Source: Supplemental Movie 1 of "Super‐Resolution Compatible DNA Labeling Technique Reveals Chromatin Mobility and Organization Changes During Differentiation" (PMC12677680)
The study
The authors make a far-red fluorescent nucleotide, silicon rhodamine-linked dCTP, intended to be built into DNA during replication. A synthetic transporter, SNTT1, is used to carry it across the cell membrane. They use it to study chromatin in human induced pluripotent stem cells (iPSCs) and in neural cells derived from them.

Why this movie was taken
It is a live time lapse of the labelling in iPSCs. Cyan ("DNA live") is a live-cell dye for total DNA; magenta ("SiR-dCTP") is the fluorescent nucleotide. There are four panels: the two on the left show wider views, the two on the right show cells at higher magnification. Whether the right panels come from the same fields is not stated. The printed clock runs from 0 to 120 min over 9 frames, about 15 min apart if evenly spaced; how time 0 relates to adding the nucleotide is not stated. The scale bar, in the lower left panel, is 50 µm.

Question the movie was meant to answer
Where and when does the nucleotide signal appear in living iPSCs, and what do the cells look like during this time?

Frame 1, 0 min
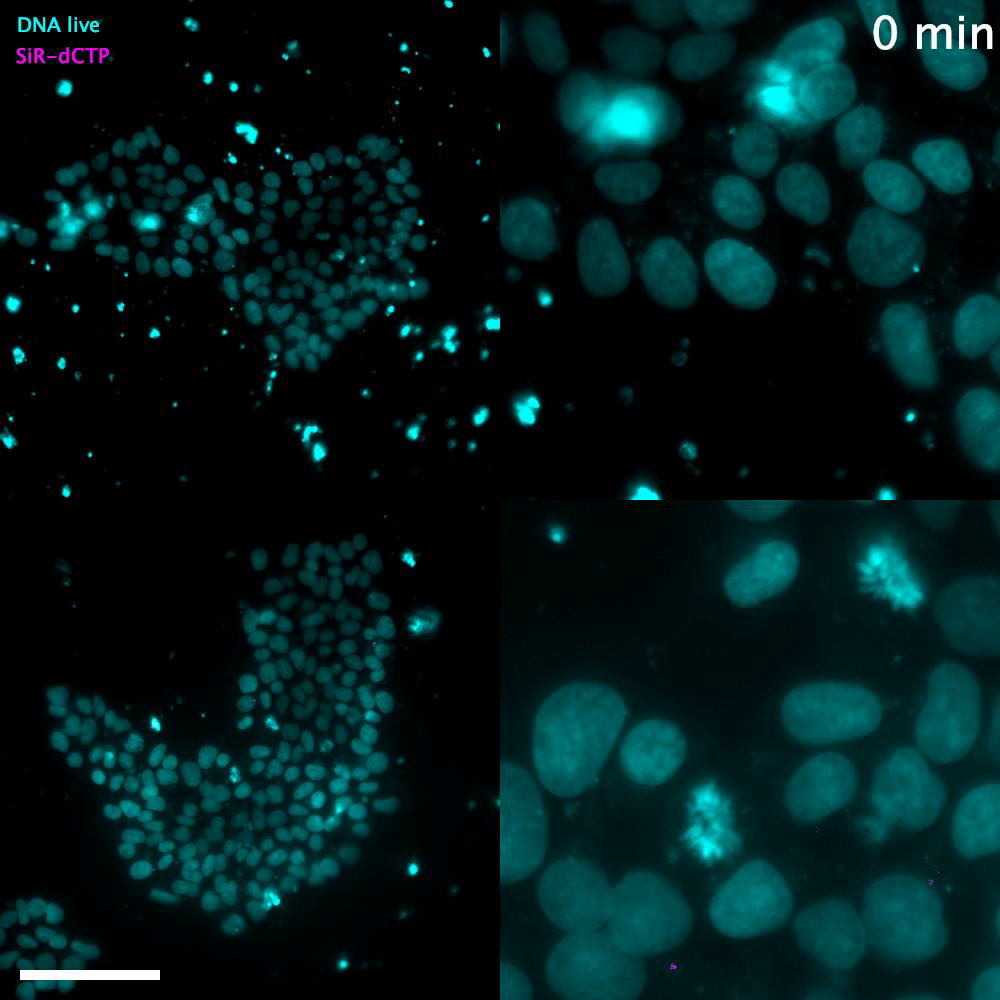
Human iPSCs grow here as tight epithelial-like colonies and divide rapidly. In other work, pluripotent cells have a short G1 and spend much of their cycle in S phase, so at any moment many nuclei should be copying DNA. Polymerases at replication forks draw on dNTPs, and the experiment asks whether they will also accept SiR-dCTP. A triphosphate is too charged to cross the membrane unaided, so SNTT1 must carry it in and release it into the cytosol, from where it can diffuse through nuclear pores. Incorporation should then mark replication sites in S-phase nuclei, whereas free or trapped nucleotide would lie elsewhere.

At the first time point the nuclei carry no visible SiR-dCTP; only a few specks appear, outside clear nuclear chromatin, perhaps aggregates or nucleotide caught at membranes or in vesicles. The DNA dye shows mostly smooth, finely textured interphase nuclei, whose cycle stage cannot be read from it. Two cells are in mitosis, with condensed chromosomes gathered into ragged plates and arms projecting, consistent with late prometaphase or metaphase. Having finished replication, they should not incorporate label until a later S phase. Compact, intensely stained bodies around and over the colonies are probably dead cells and fragments, already present at clock zero.

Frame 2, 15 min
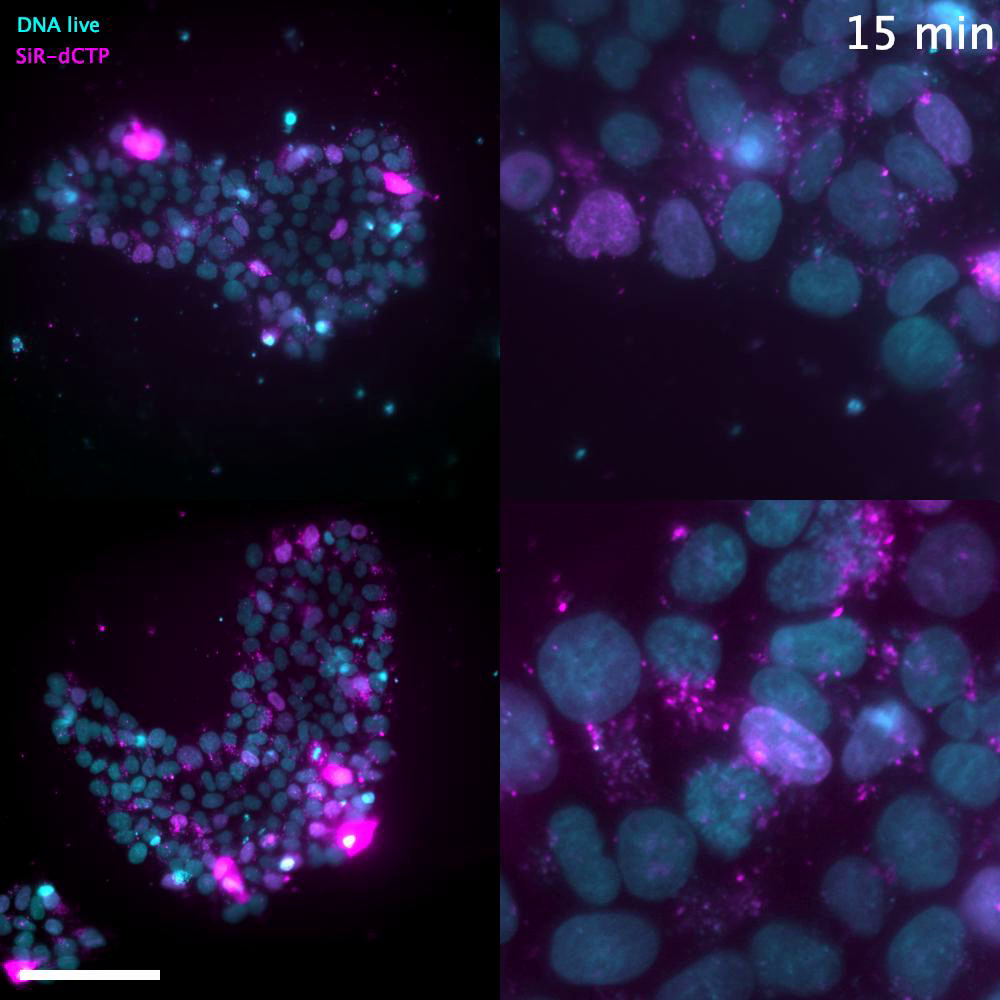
The iPSCs have taken up SiR-dCTP within this interval, and some nuclei now carry it. Most cells hold it as puncta clustered beside the nucleus, probably endosomes or transporter-nucleotide aggregates, so much of it may still be trapped, and a faint haze lies over whole cells and medium. A minority of nuclei stand out above this haze, as expected if only S-phase cells incorporate label. Human forks copy roughly 1–2 kb per minute, so 15 min could be enough. One strongly labelled nucleus shows a rim and internal rings, perhaps late-replicating chromatin at the envelope and nucleoli. Unequal uptake remains an alternative.

A few cells are flooded with label, suggesting leaky membranes. The colonies keep their outlines and debris has gone, as a medium change would do. The magnified views enlarge fixed parts of these colonies, yet nuclei have rearranged so much that the two mitoses cannot be followed. That is a lot for 15 min, so labelling and washing may have taken longer than the clock suggests. One wide-view cell holds a condensed metaphase-like plate without detectable label.

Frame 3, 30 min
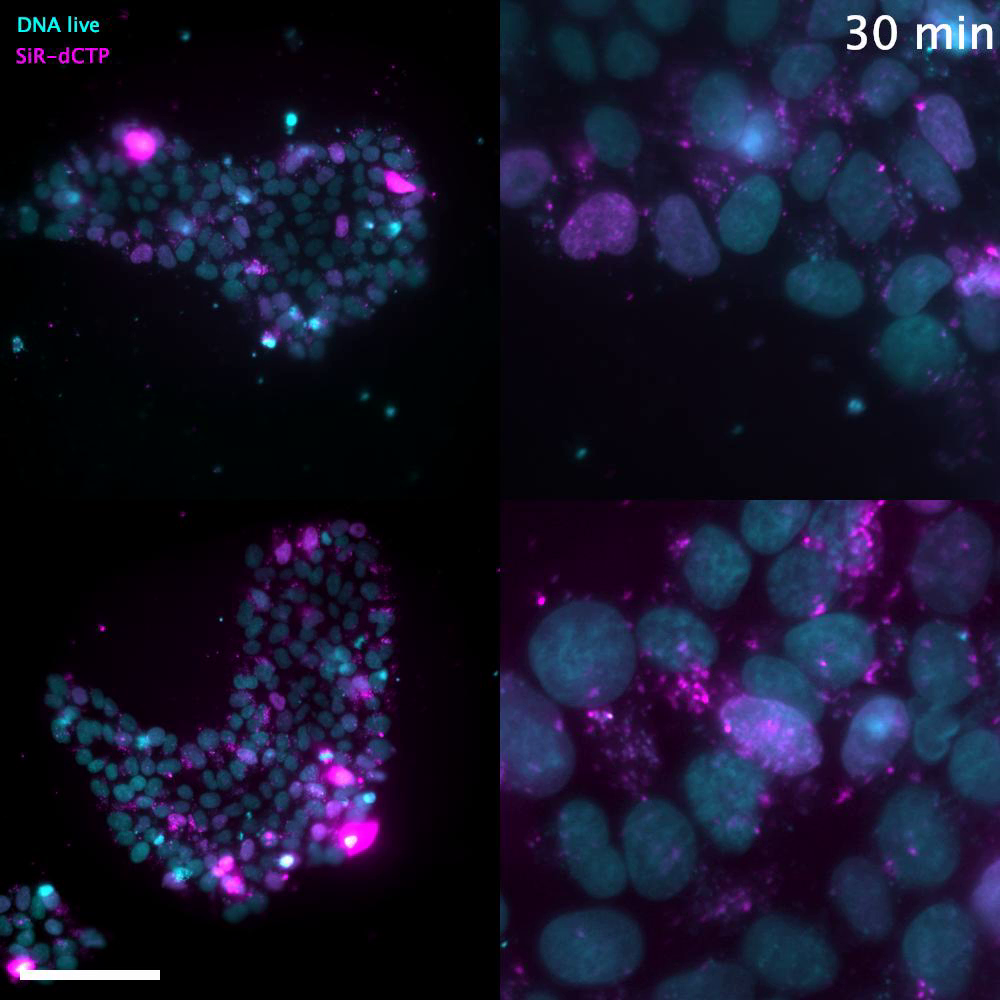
The same minority of nuclei hold SiR-dCTP, and in the magnified cells, which can now be matched, no neighbour has clearly switched from unlabelled to labelled. The haze over medium and colonies is already fading while the labelled nuclei keep their excess over their neighbours, as expected if unincorporated nucleotide is leaving and the nuclear part is bound. The brightest nucleus has changed from a rim and internal rings to granules across its whole area. Since incorporated label should stay in place, new foci may have been added, but rotation, a different focal plane or overlying puncta could also explain it, so my late-replication reading is weaker.

Perinuclear puncta persist and rearrange, as expected of endosomes still holding cargo. The coarse, ragged nucleus remains in interphase with a smoother outline. In the wide view the unlabelled mitotic plate has turned within its cell but stays condensed, so this cell is still in metaphase or close to it, probably with its spindle rotating. One flooded cell at a colony edge now appears as several rounded bodies, probably a dying cell breaking up.

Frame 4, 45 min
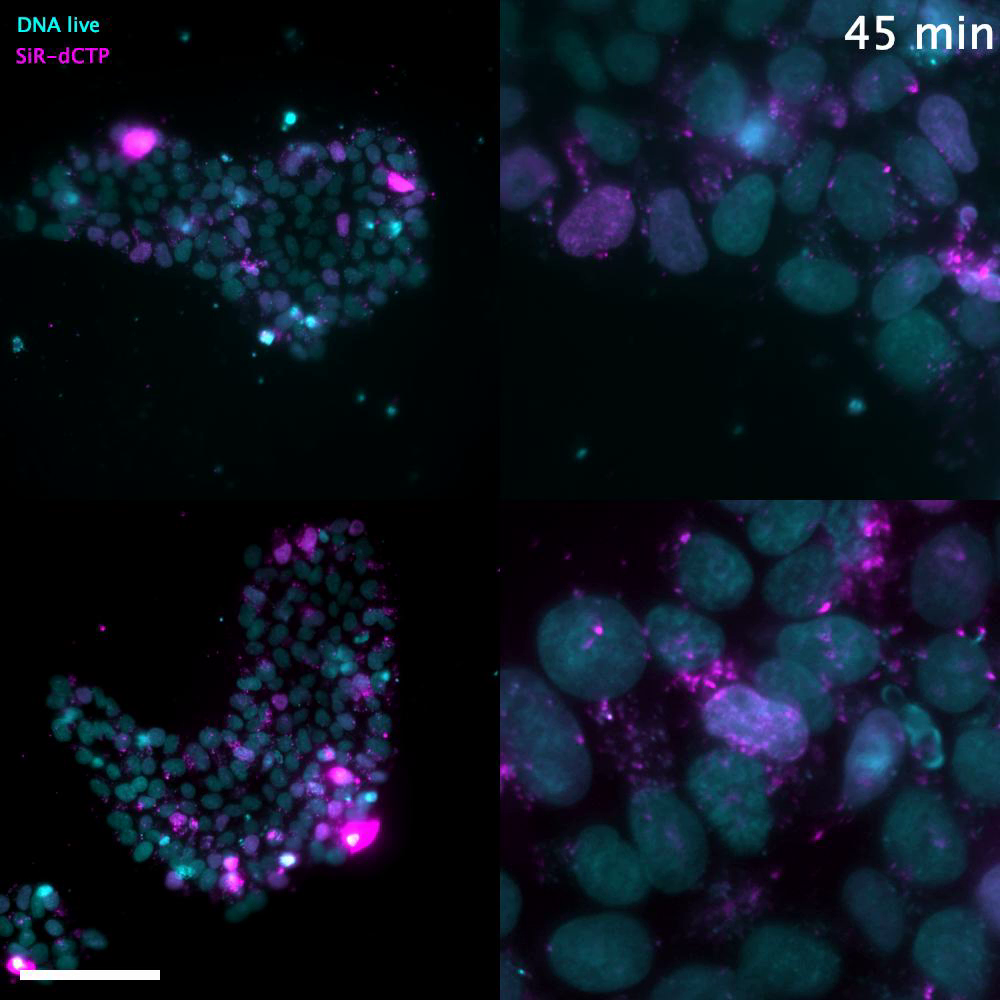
Nuclear SiR-dCTP stays with the cells that already had it, and no matched neighbour clearly joins them. The faint signal over other nuclei is fading while the labelled ones keep their excess, which favours label bound in DNA over free nucleotide without proving it. The brightest nucleus has become indented, and its strongest granules have given way to a finer pattern with a brighter edge and darker internal patches, possibly nucleoli. Incorporated label should not vanish this fast, so some granules at 30 min were probably overlying puncta or another focal plane. Two puncta now over a large round, otherwise unlabelled nucleus show how mobile cargo can mimic nuclear label.

Nearby, a pale folded nucleus has become small, hollow-looking bodies with bright DNA rims, resembling the marginal chromatin condensation of apoptosis, and the adjacent nucleus has tapered. In the wide view the unlabelled mitotic plate has broadened and begins to look two-armed, perhaps early anaphase. The coarse, unlabelled nucleus is scalloped again but shows no separate chromosomes.

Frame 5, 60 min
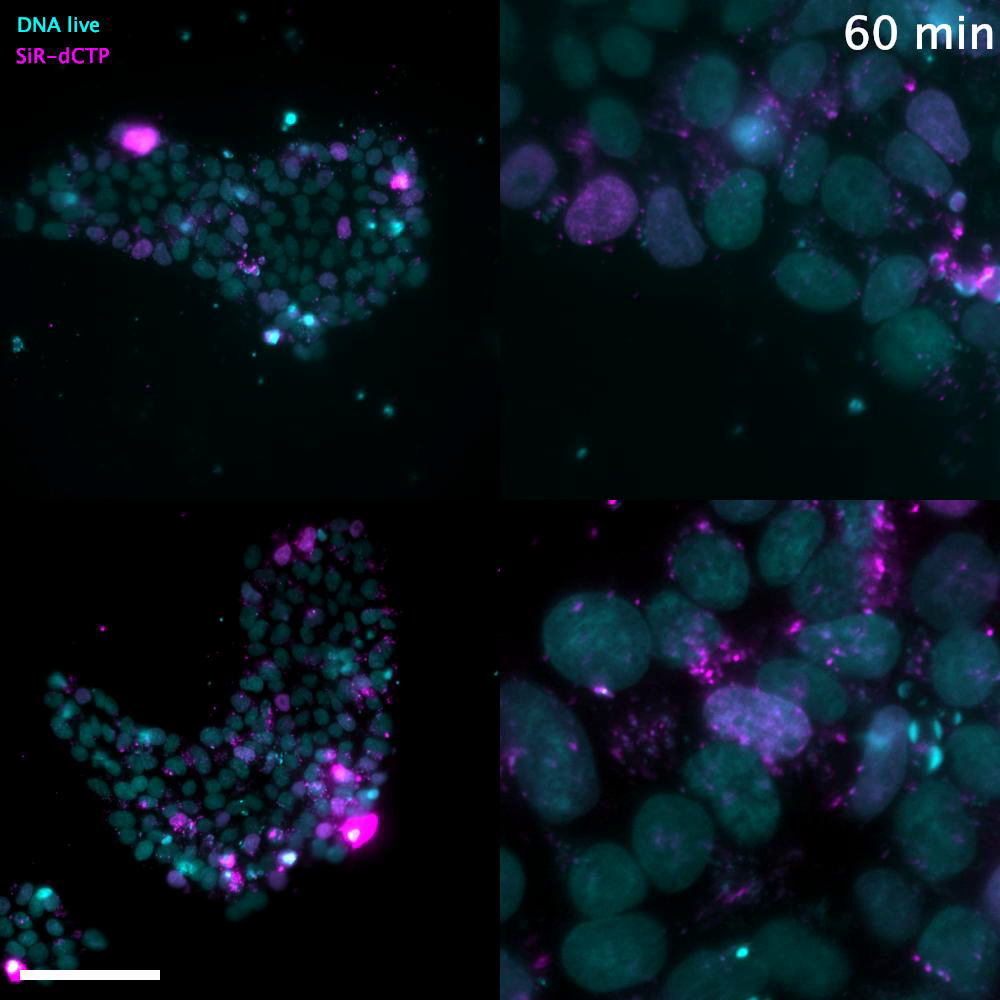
An iPSC has completed chromosome segregation: the unlabelled plate followed in the wide view is now two separate compact chromatin masses, as in telophase. Neither carries detectable SiR-dCTP, as expected if this cell had finished replication before usable nucleotide arrived. At least some cells therefore still divide after labelling.

The dying iPSC has moved further into apoptosis. Its hollow, rimmed chromatin has broken into several compact bodies, some crescent-shaped and DNA-rich, as in karyorrhexis. The neighbouring nucleus is longer and bent but intact, perhaps squeezed by or wrapping around the remains. In one colony, a flooded edge cell has shrunk from a wedge to small lumps, consistent with another death.

The diffuse SiR-dCTP signal has almost gone from medium and unlabelled nuclei, whereas labelled nuclei keep their excess. SNTT1-loaded cells are known to export unused nucleotide within an hour (PMC10119924), although bleaching could contribute. No matched neighbour clearly gains label. The brightest nucleus looks patchier again, probably from focus and rotation. The coarse, scalloped nucleus is smooth-edged once more.

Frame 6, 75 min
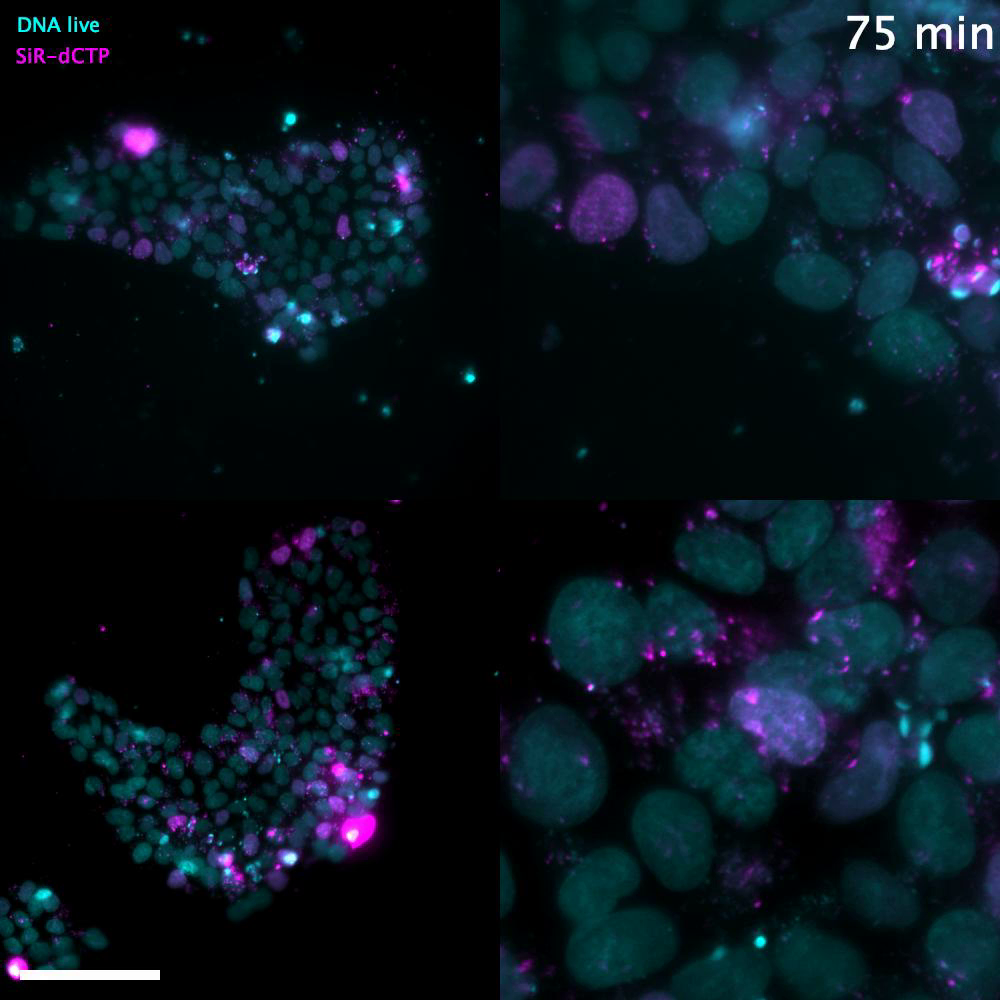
The iPSCs continue to hold nuclear SiR-dCTP in the same cells, and again no matched neighbour clearly gains it. The labelled nuclei have not brightened relative to unlabelled ones either, so incorporation looks like an early pulse. Published SNTT1 protocols load cells for about 5 min and then return them to medium (PMC10119924); if that was done here, supply would have stopped early, and cells entering S phase later would find little label. The brightest nucleus now has strong patches at one end and along one margin; cargo lying against it is likelier than new replication foci, since puncta around nearby nuclei have also regrouped.

The two daughter chromatin masses of the dividing cell have widened and dimmed, as expected of decondensing early G1 nuclei, and remain unlabelled. The apoptotic chromatin stays as compact bodies. The neighbouring nucleus has broadened while staying curved, so its narrowing was reversible. Another fragmented cell, which was flooded with label at first, shows rounded bodies with DNA-rich caps among SiR-dCTP clumps, probably also apoptotic. The coarse nucleus is notched again without condensing, which favours a pliable interphase nucleus.

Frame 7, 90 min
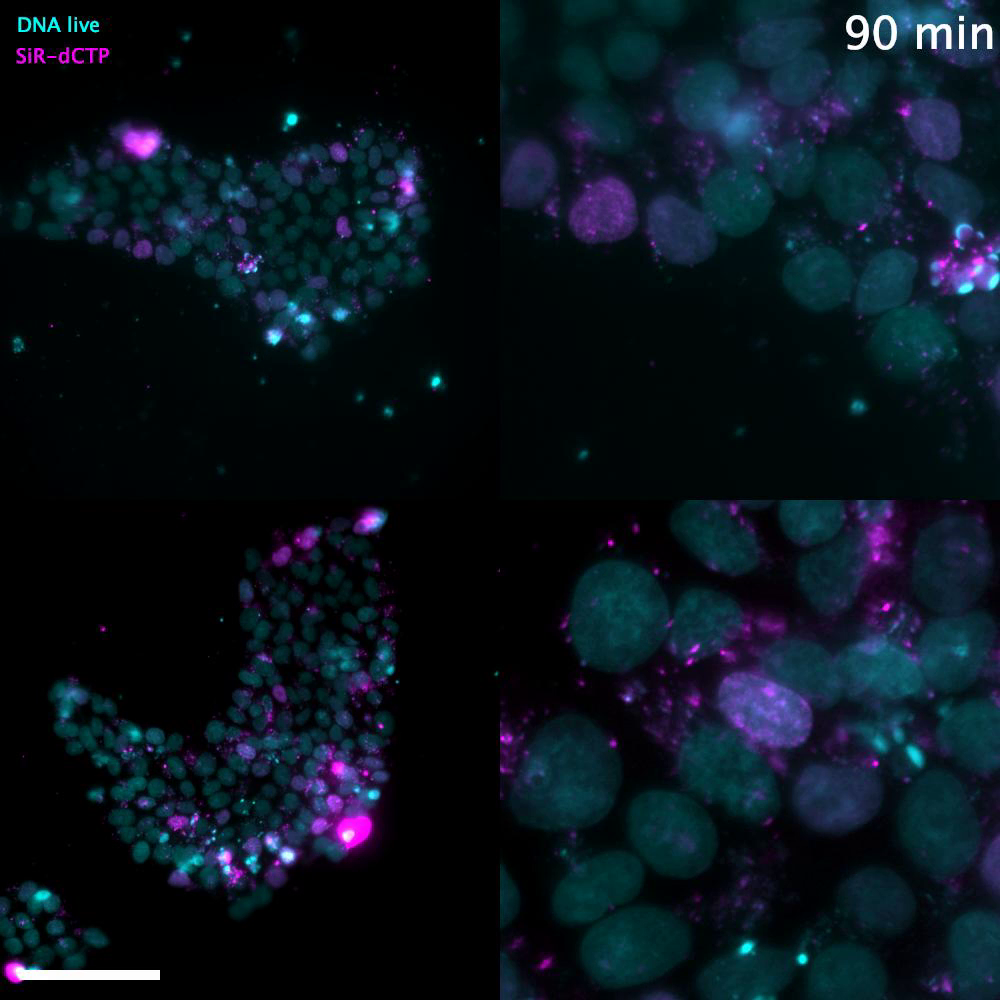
The nucleus beside the apoptotic remains has recovered its shape, going from a curved bean to a plump, smooth oval. That confirms reversible deformation and makes death unlikely. Pluripotent nuclei are known to be soft, with little lamin A, so crowding or cytoskeletal pull probably bent it and has now eased. The nearby DNA-rich fragments stay compact; some look fainter, perhaps from focus rather than digestion. The coarse nucleus has lost most of its deep notch without condensing, again as expected of a pliable interphase nucleus.

The brightest SiR-dCTP nucleus has lost the strong patches at its end and margin but keeps label throughout, in fine granules with a few stronger foci. This supports mobile cargo lying over a stable, probably DNA-bound signal. Other labelled nuclei also persist, and still no matched neighbour clearly gains label. Death is becoming more common: new lumpy, DNA-dense bodies have appeared along the lower edge of the larger colony, which fits chromatin condensing in several cells at once. At that colony's tip, a body rich in both SiR-dCTP and DNA dye has appeared, possibly a dead cell that drifted in.

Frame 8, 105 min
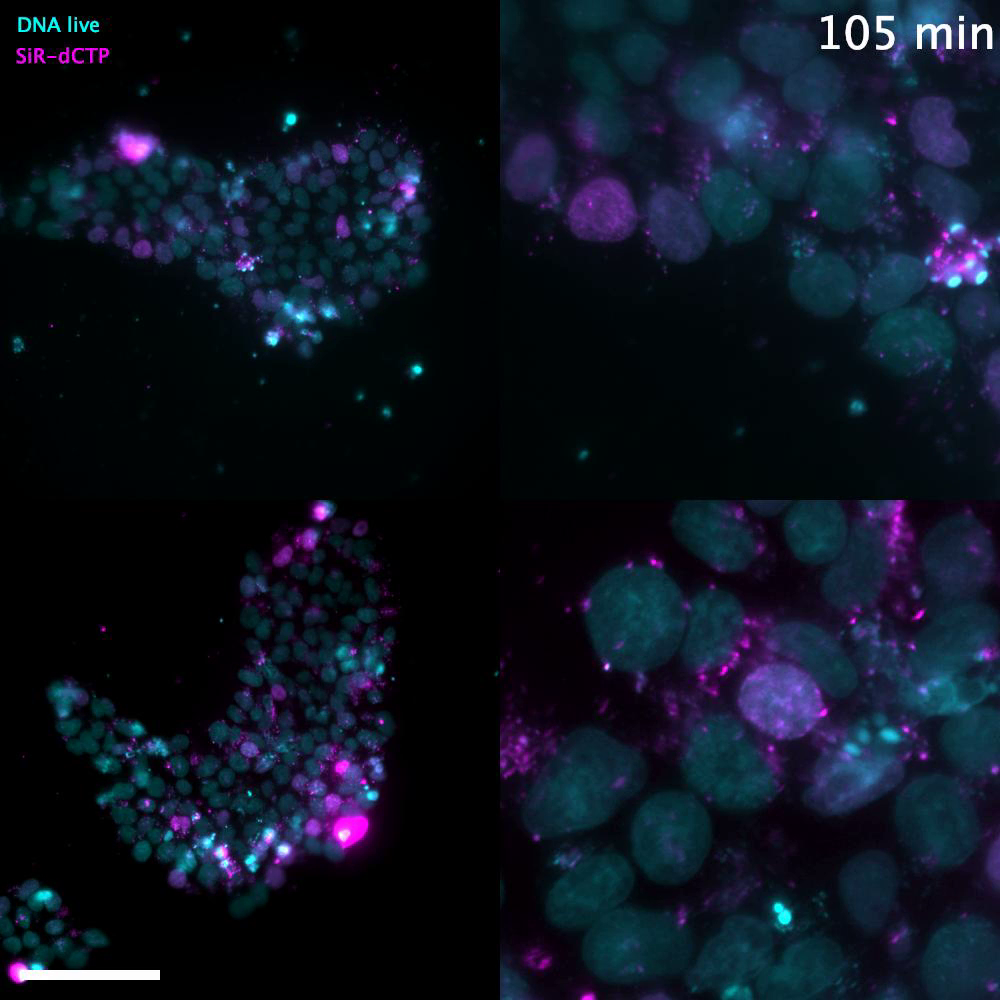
The nucleus beside the apoptotic remains has bent again, from a plump oval to a slanted, creased shape, with compact DNA-rich fragments now against or over its upper edge. Its repeated bending without condensation again fits a soft nucleus in a living cell. That cell may be engulfing the remains, as healthy epithelial neighbours often do, but without a membrane marker simple crowding is equally possible. Its streaks of stronger signal probably come from folding or overlap. On the other side of the fragments, folded chromatin with bright rims has appeared, resembling the hollow stage of the earlier death, so a second cell there may be entering apoptosis. DNA-dense bodies are also spreading in both colonies.

The brightest SiR-dCTP nucleus has rounded up yet stays finely granular throughout, with a strong punctum at its margin. Label that follows the chromatin through such reshaping fits DNA-bound nucleotide. Nearby puncta now line the edge of an otherwise unlabelled nucleus. No matched neighbour clearly gains label, and the coarse nucleus remains in interphase.

At the colony tip, the double-positive body has apparently moved several cell widths, supporting a loose dead cell.

